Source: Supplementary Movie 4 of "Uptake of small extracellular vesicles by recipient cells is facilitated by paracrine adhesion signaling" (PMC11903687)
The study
The authors add small extracellular vesicles (sEVs) released by human tumour cells to living human cells and image single vesicles and single membrane molecules, to learn how vesicles interact with the recipient cell's plasma membrane and are taken up.

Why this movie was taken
It belongs to a set of two-colour recordings of different membrane molecules near vesicles. The recipient is a living PZ-HPV-7 cell (normal human prostate epithelium), seen by TIRF microscopy, which shows the plasma membrane against the glass. Green: single molecules of TMR-labelled Halo7-GPI, a GPI-anchored protein used as a lipid raft marker. Magenta: a single sEV carrying CD63-Halo7 labelled with SF650T; in the related experiments such vesicles come from PC-3 prostate cancer cells. The caption does not say which magenta spot is the vesicle. Single panel. Recorded at video rate (about 33 ms per frame) and replayed in real time; no clock is printed. The white scale bar has no stated length. Any yellow arrowheads were added by the authors.

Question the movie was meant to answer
How do single GPI-anchored protein molecules in the membrane behave relative to the vesicle over time?

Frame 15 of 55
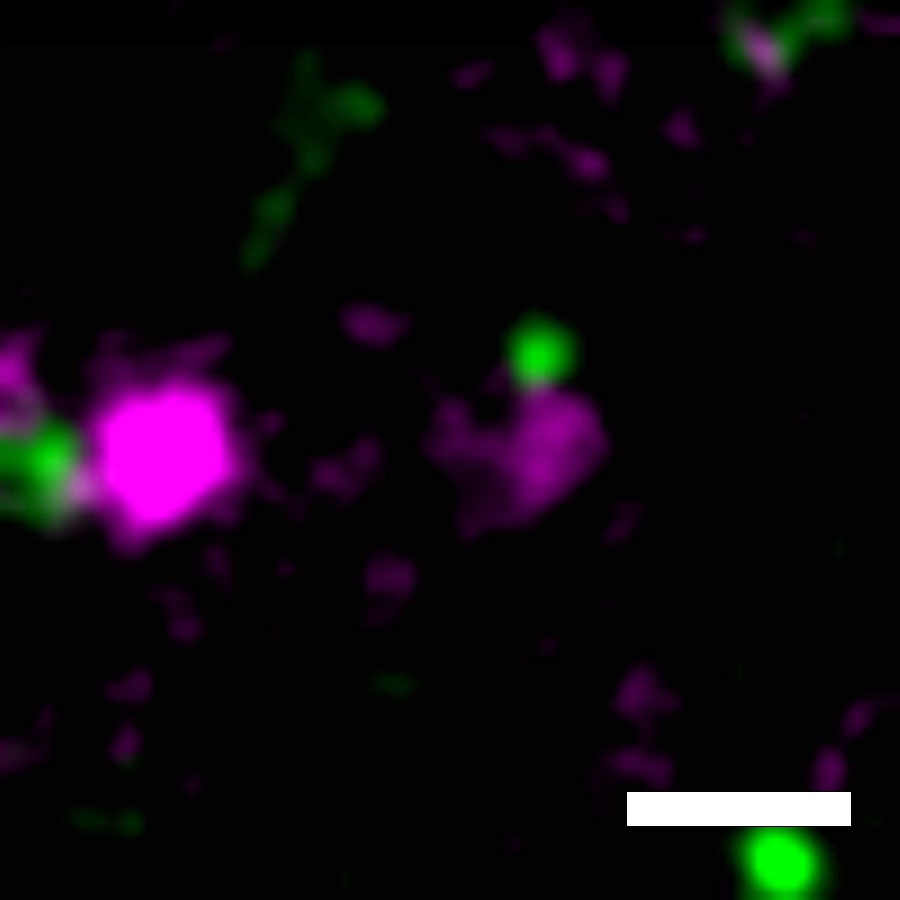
The cell's plasma membrane, lying against the glass, carries Halo7-GPI, a protein held only in the outer leaflet by a glycolipid anchor. With no cytoplasmic tail, such a protein cannot bind the cytoskeleton or endocytic adaptors directly. In other cells mobile GPI proteins cover a few hundred nanometres per 33 ms frame, but the GPI protein Thy1 also stalls for up to a few seconds with no vesicle present (PMC5691105). The tumour vesicle, marked by the tetraspanin CD63, can bind laminin on the cell surface through its integrins and the ganglioside GM1 (PMC12042775). The experiment asks whether GPI molecules arrive and linger at a bound vesicle more than they would elsewhere.

At this moment, one sharp Halo7-GPI molecule touches the edge of a dim, irregular CD63-channel patch. Another GPI signal abuts a much brighter, compact CD63 source, and a third compact spot lies far from both. Either CD63 source could be the vesicle; the compact one probably carries more dye, while the weak scattered specks are probably background. Elsewhere, faint, drawn-out GPI signals may be molecules moving during the exposure. Both GPI contacts are partial overlaps at the rim, and with a 500 nm scale bar the spots are blur, not vesicle outlines. One frame cannot distinguish binding from chance passage; dwell time will be the test.

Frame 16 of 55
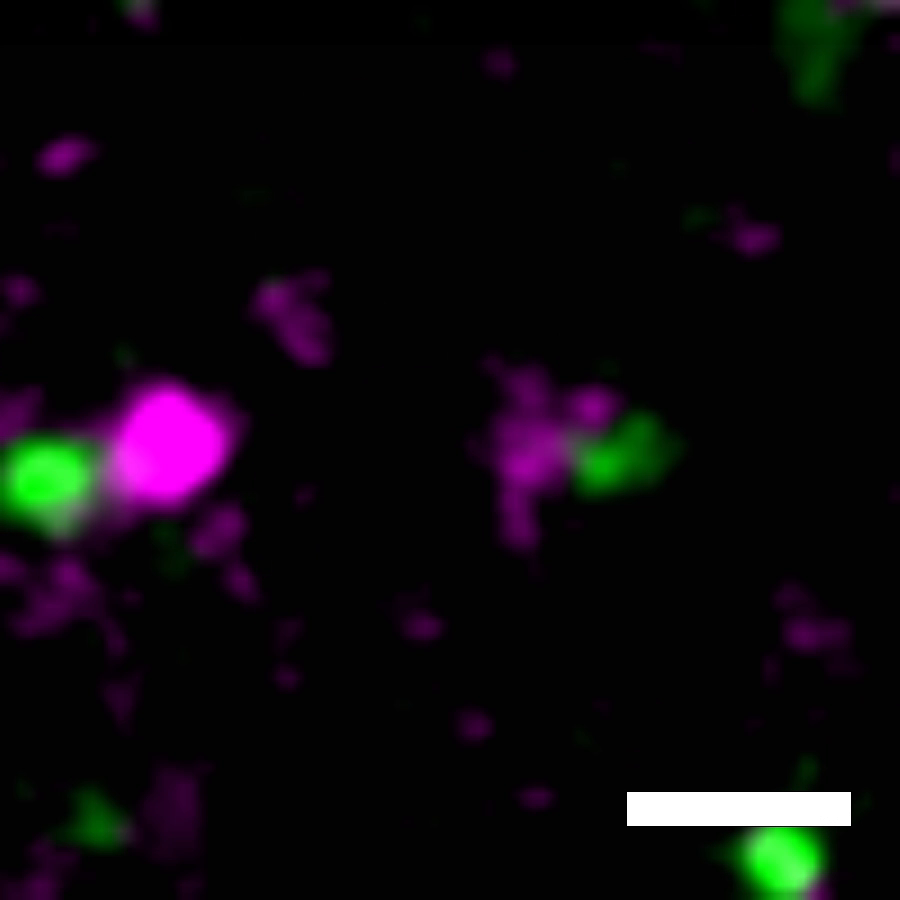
Over one 33 ms step, the GPI molecules show two kinds of motion. Beside the dim CD63 patch, a GPI molecule has gone from one side of the rim to another, about half a scale-bar length, and its signal is now fainter and smeared. If it is the same molecule, it is diffusing quickly while staying near the vesicle candidate, as a lipid-anchored protein might if weakly held by a raft-like zone. One molecule leaving as another arrives would look the same. The patch reshapes but keeps its place, so its ragged outline is probably noise on a weak source.

The GPI signal next to the bright CD63 source barely moves and becomes more compact, as a slowed molecule would. However, the GPI spot far from both sources is equally still, so immobility alone does not show vesicle capture. The faint drawn-out GPI signal has vanished, consistent with fast diffusion or noise.

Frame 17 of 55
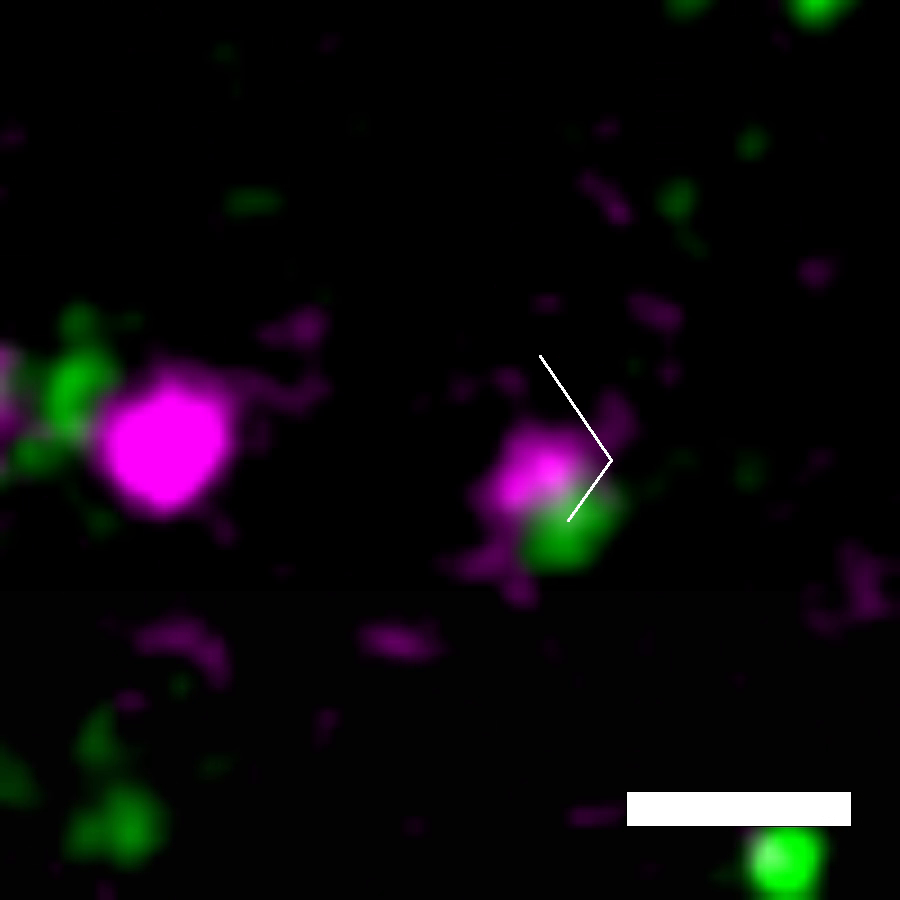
The Halo7-GPI molecule keeps moving but stays at the dim CD63 patch, as expected if a vesicle holds it loosely rather than pinning it. A white line, apparently the authors' track, now joins its last three positions and ends on the present GPI signal, so they treat these as one molecule and probably regard this patch as the vesicle. The latest step, about a third of a scale-bar length, is shorter than the previous half, and the molecule now overlaps the patch's edge. Two steps cannot establish slowing, and a random walk could also turn back like this. The CD63 signal is more compact, supporting a single small source blurred by noise.

Beside the bright CD63 source, the compact GPI signal is replaced by a fainter, elongated one further along the rim. That weakens the earlier hint of slowing there: the molecule moved, or another replaced it. The distant GPI molecule remains still, probably immobilised independently of either CD63 source.

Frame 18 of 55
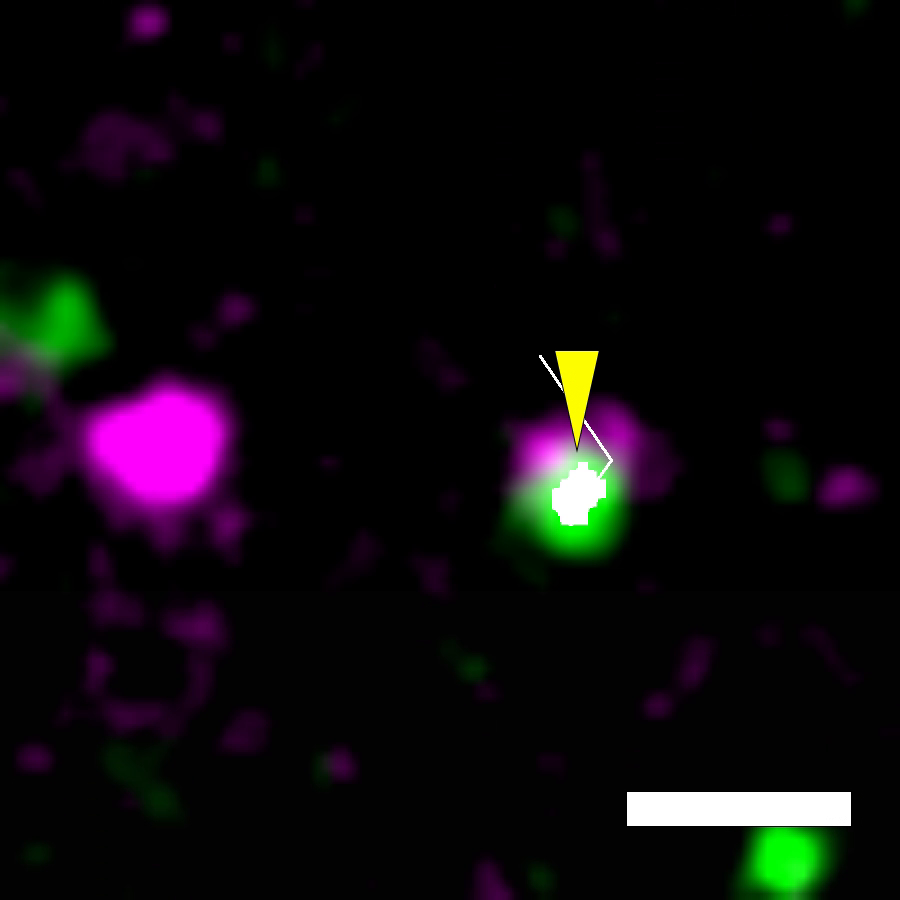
The Halo7-GPI molecule at the dim CD63 patch has slowed sharply, as expected if it has entered a zone beneath the vesicle that holds it briefly. After steps of about 280 and then 170 nm, it moves only about 50 nm, inward toward the CD63 signal, and becomes rounder and more than twice as bright. A molecule that wanders less during the exposure concentrates its light, although blinking or a second GPI molecule arriving could also brighten it. The solid white core sits on the GPI peak and is probably display saturation, so it says the spot is bright, not that the two labels coincide. The authors' arrowhead, their mark for a colocalisation event, appears here and strengthens the case that this patch is the vesicle. A single short step can still occur by chance.

Beside the bright CD63 source, the GPI signal now lies about a third of a scale-bar length farther off, so there is no sign of retention there, if it is the same molecule. The distant GPI molecule remains immobile without a vesicle.

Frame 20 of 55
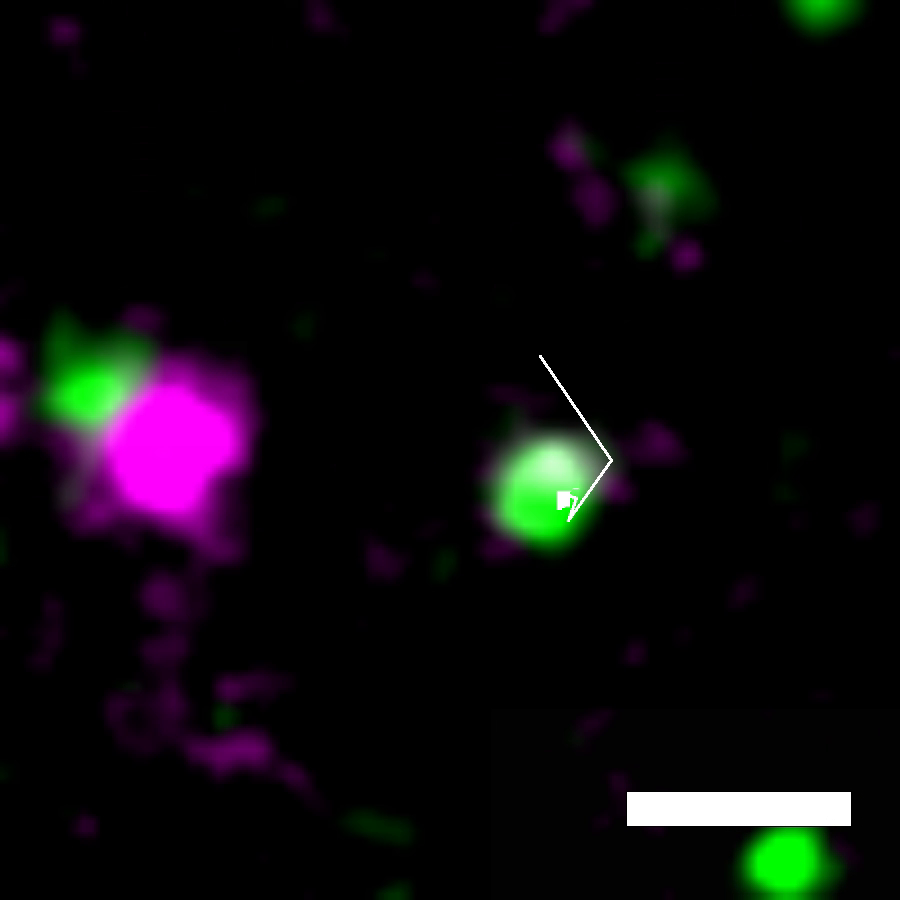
The Halo7-GPI molecule is now dwelling at the dim CD63 patch rather than passing by, and it lies almost centred on it, within about 40 nm of the CD63 signal's middle. After its early long steps, its last three have each been about 50 nm or less, and its track folds into tight turns. It therefore stays confined for roughly 100 ms, far slower than free GPI diffusion in other cells. A small raft-like zone under the vesicle, trapping the lipid anchor, would explain this, but these frames do not show raft lipids. The spot stays round and bright. The arrowhead disappears although overlap is as close as before, so its absence cannot be read as the molecule having left, and the shrinking white core only means that fewer points saturate.

Beside the bright CD63 source, a GPI signal has returned to the rim, so my earlier reading of no retention there was premature, though it may be a different molecule. The distant GPI molecule moves less than 15 nm per step, so confinement alone still cannot prove vesicle trapping.

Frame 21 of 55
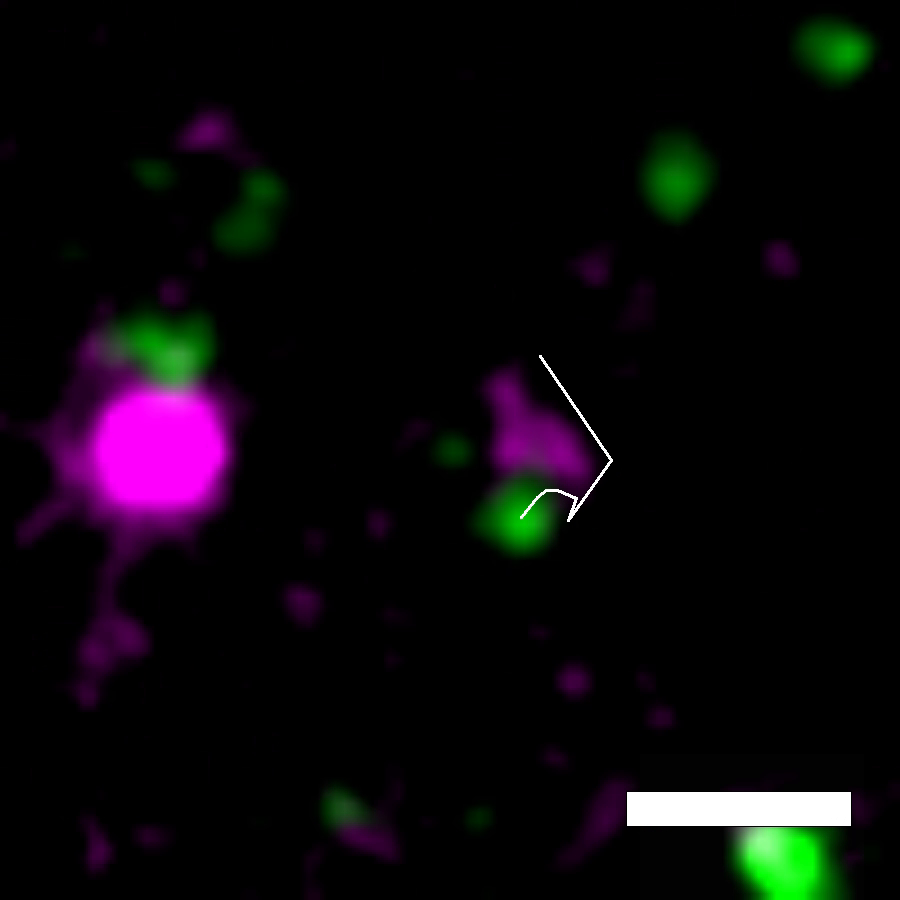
The Halo7-GPI molecule is loosening its hold on the dim CD63 patch but has not escaped. Its latest step, about a sixth of a scale-bar length, is longer than the recent ones though still well below its first. It carries the molecule out from the overlap to the patch's edge. A weak raft-like trap that lets the lipid anchor wander and sometimes slip out would behave this way, but so could a random step by a slow molecule.

Its signal has also dimmed markedly. Besides blinking or motion blur, a second GPI molecule may have left or bleached. In other cells GPI proteins form short-lived dimers, so the brighter interval could have been one, but nothing here resolves two molecules.

At the bright CD63 source, the GPI signal shifts along the rim by over a third of a scale-bar length, so it is mobile or has been replaced. Away from both sources, another GPI signal sharpens with little displacement, again showing that slow molecules occur without a vesicle.

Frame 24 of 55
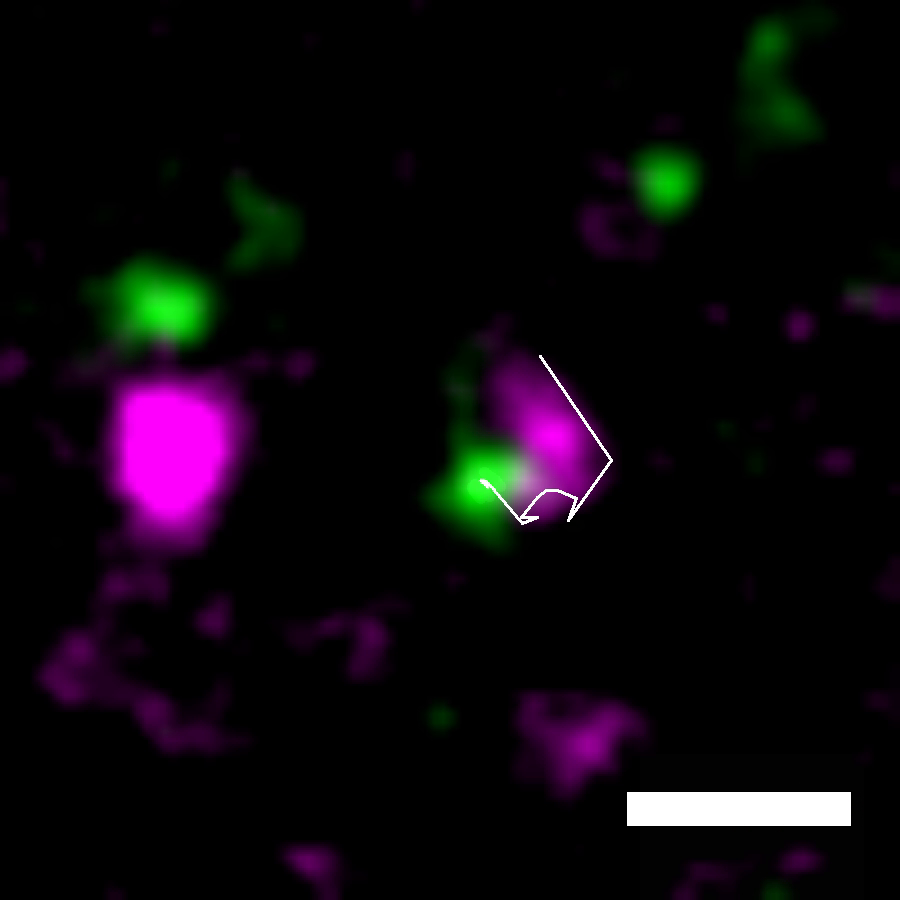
The Halo7-GPI molecule stays with the dim CD63 patch but changes its place on it. It makes two back-and-forth steps of under a tenth of a scale-bar length, overlapping the patch's edge again, then jumps about a quarter of a length around the rim without moving outward. My loosening reading was therefore premature. Pausing, hopping and pausing again would fit several weak holding sites beneath or around the vesicle, perhaps raft-like, but one hop could be chance.

Its signal ends brighter and drawn out, arguing against permanent bleaching of a partner as the cause of the earlier dimming. Blinking, or a second molecule arriving, remains possible.

At the bright CD63 source, the GPI signal draws away and loses its overlap. Of the two slow molecules away from vesicles, one stays put, while the brightest vanishes within one frame after long immobility, by bleaching, blinking or leaving the edge of view.

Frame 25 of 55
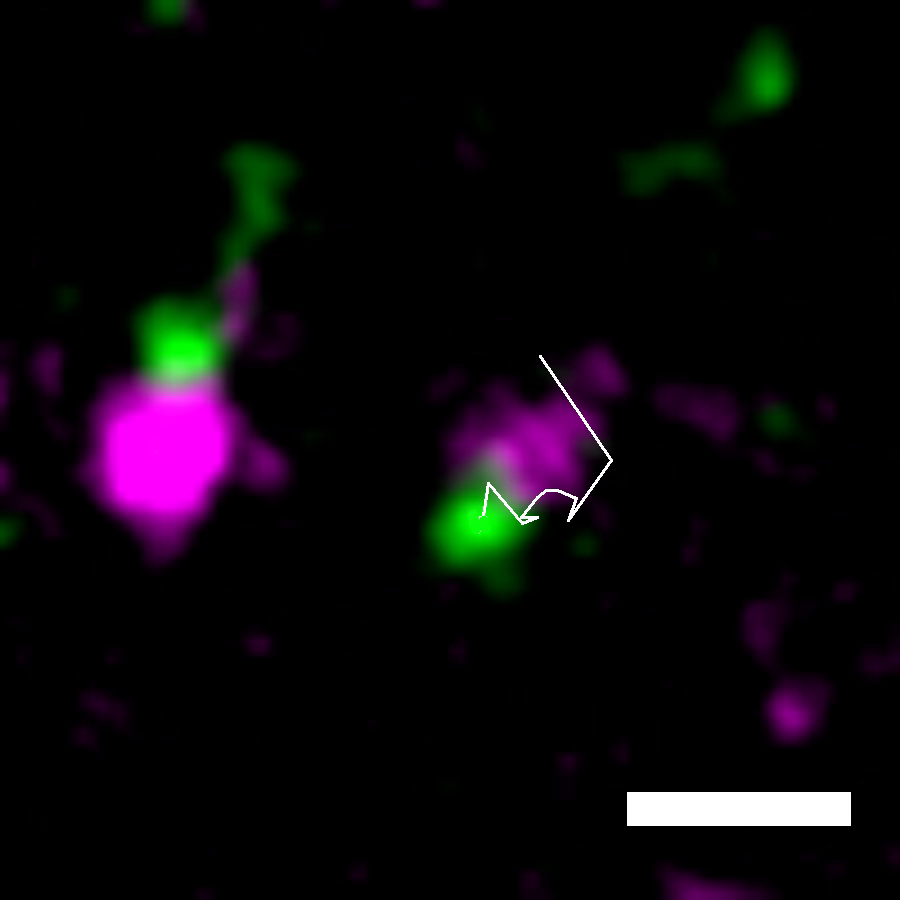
The Halo7-GPI molecule slips outward from the dim CD63 patch but keeps contact with its edge. Its step, about a fifth of a scale-bar length, resembles the hop just before it but points away from the CD63 signal, leaving a narrow overlap. Two longer steps in a row fit a lipid anchor leaving one tight holding site while still lingering around the vesicle. They could equally be the start of escape, or ordinary slow diffusion. The spot stays bright and becomes rounder, so the molecule has not resumed the fast motion that smeared it at first.

At the bright CD63 source, a GPI signal moves back and overlaps the rim again, so the separation just before was brief. Repeated returns suggest loose retention there too, if one molecule is responsible. Away from both sources, the remaining slow GPI molecule fades and smears, as if released or blinking, while a drawn-out signal nearby becomes compact. Transient slowing therefore also happens without a detectable vesicle.

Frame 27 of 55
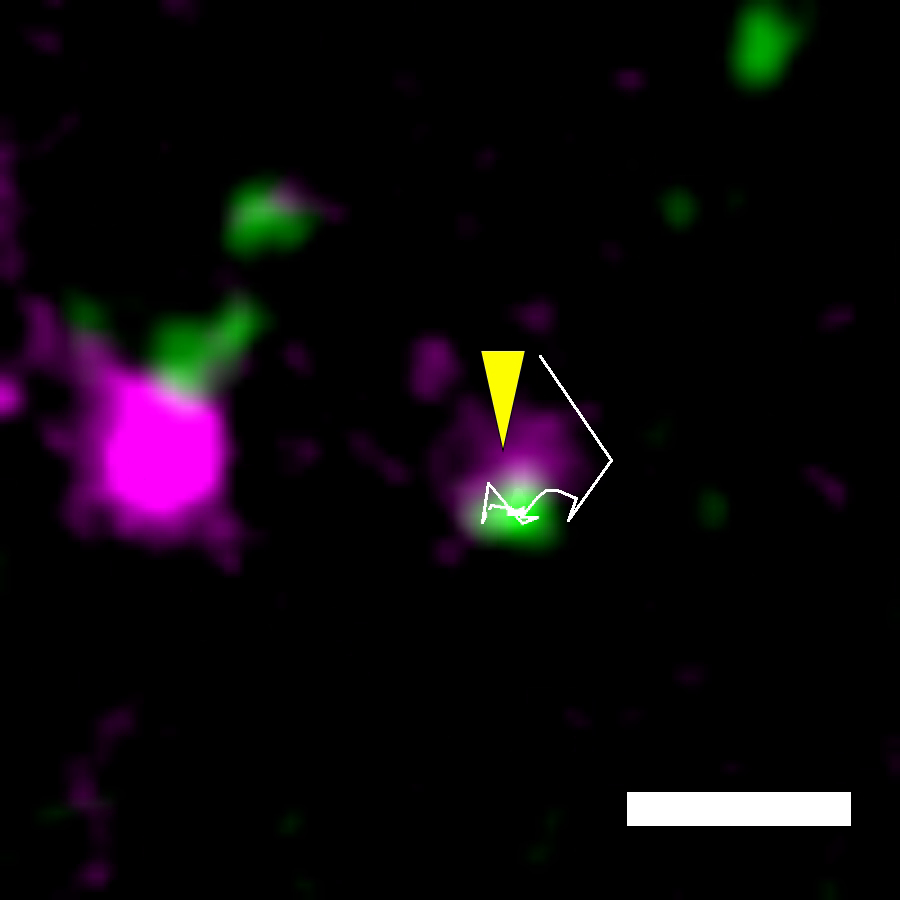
The Halo7-GPI molecule is recaptured at the dim CD63 patch instead of escaping, so the outward slip just before was a brief excursion. It first steps back inward by less than a tenth of a scale-bar length, then about an eighth along the rim, ending where its track folded into the tight zigzag. Return to the same spot favours a persistent holding site at the vesicle's edge, perhaps a small raft-like zone, over a series of unrelated pauses, though a slow random walk could also double back. The authors' arrowhead reappears, so colocalisation probably resumes.

If the track is one molecule, it has now stayed near the vesicle for about 400 ms, long for freely diffusing GPI proteins. Its signal dims and then brightens within these two steps, so brightness is poor evidence for a partner joining or leaving.

At the bright CD63 source, a GPI signal keeps touching the rim but becomes drawn out, suggesting looser retention or two neighbouring molecules.

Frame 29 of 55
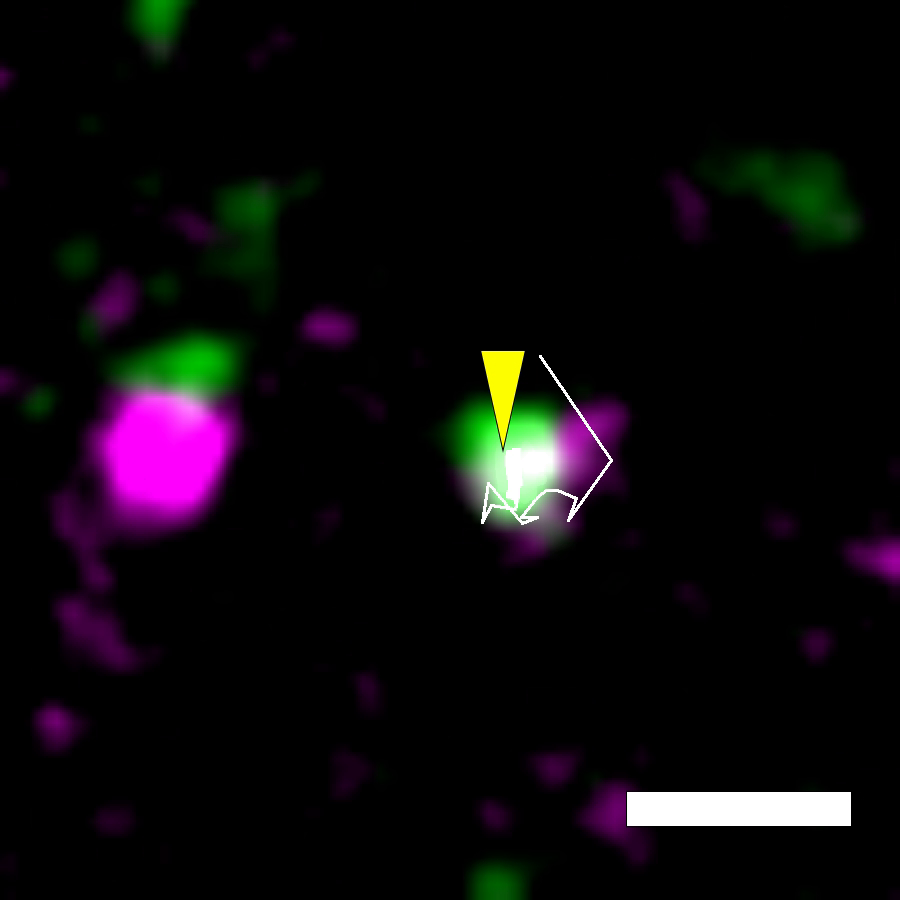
The Halo7-GPI molecule moves from the rim back into the middle of the CD63 signal and settles there, within about 45 to 60 nm of the vesicle candidate's centre, about as deep as at its first pause. One inward step of about 80 nm is followed by one of under 40 nm, so it does not drift on across the patch. This suggests that the holding area reaches beneath the vesicle, beyond the rim site I inferred earlier. The anchor may hop between weak sites in a shared raft-like zone, but two steps do not show this, and the vesicle's centre is hard to locate in so weak a CD63 signal. The authors' arrowhead persists through both steps, so this counts as a longer colocalisation than the first.

The GPI spot also grows larger and brighter, as if a second GPI molecule had joined, though blinking remains possible. The white overlap is where both labels are strong.

At the bright CD63 source, a GPI signal comes within about 120 nm of its centre for one frame, then returns to the rim. Away from both sources, GPI signals jump, smear or are replaced between frames, a sharp contrast with this retention.

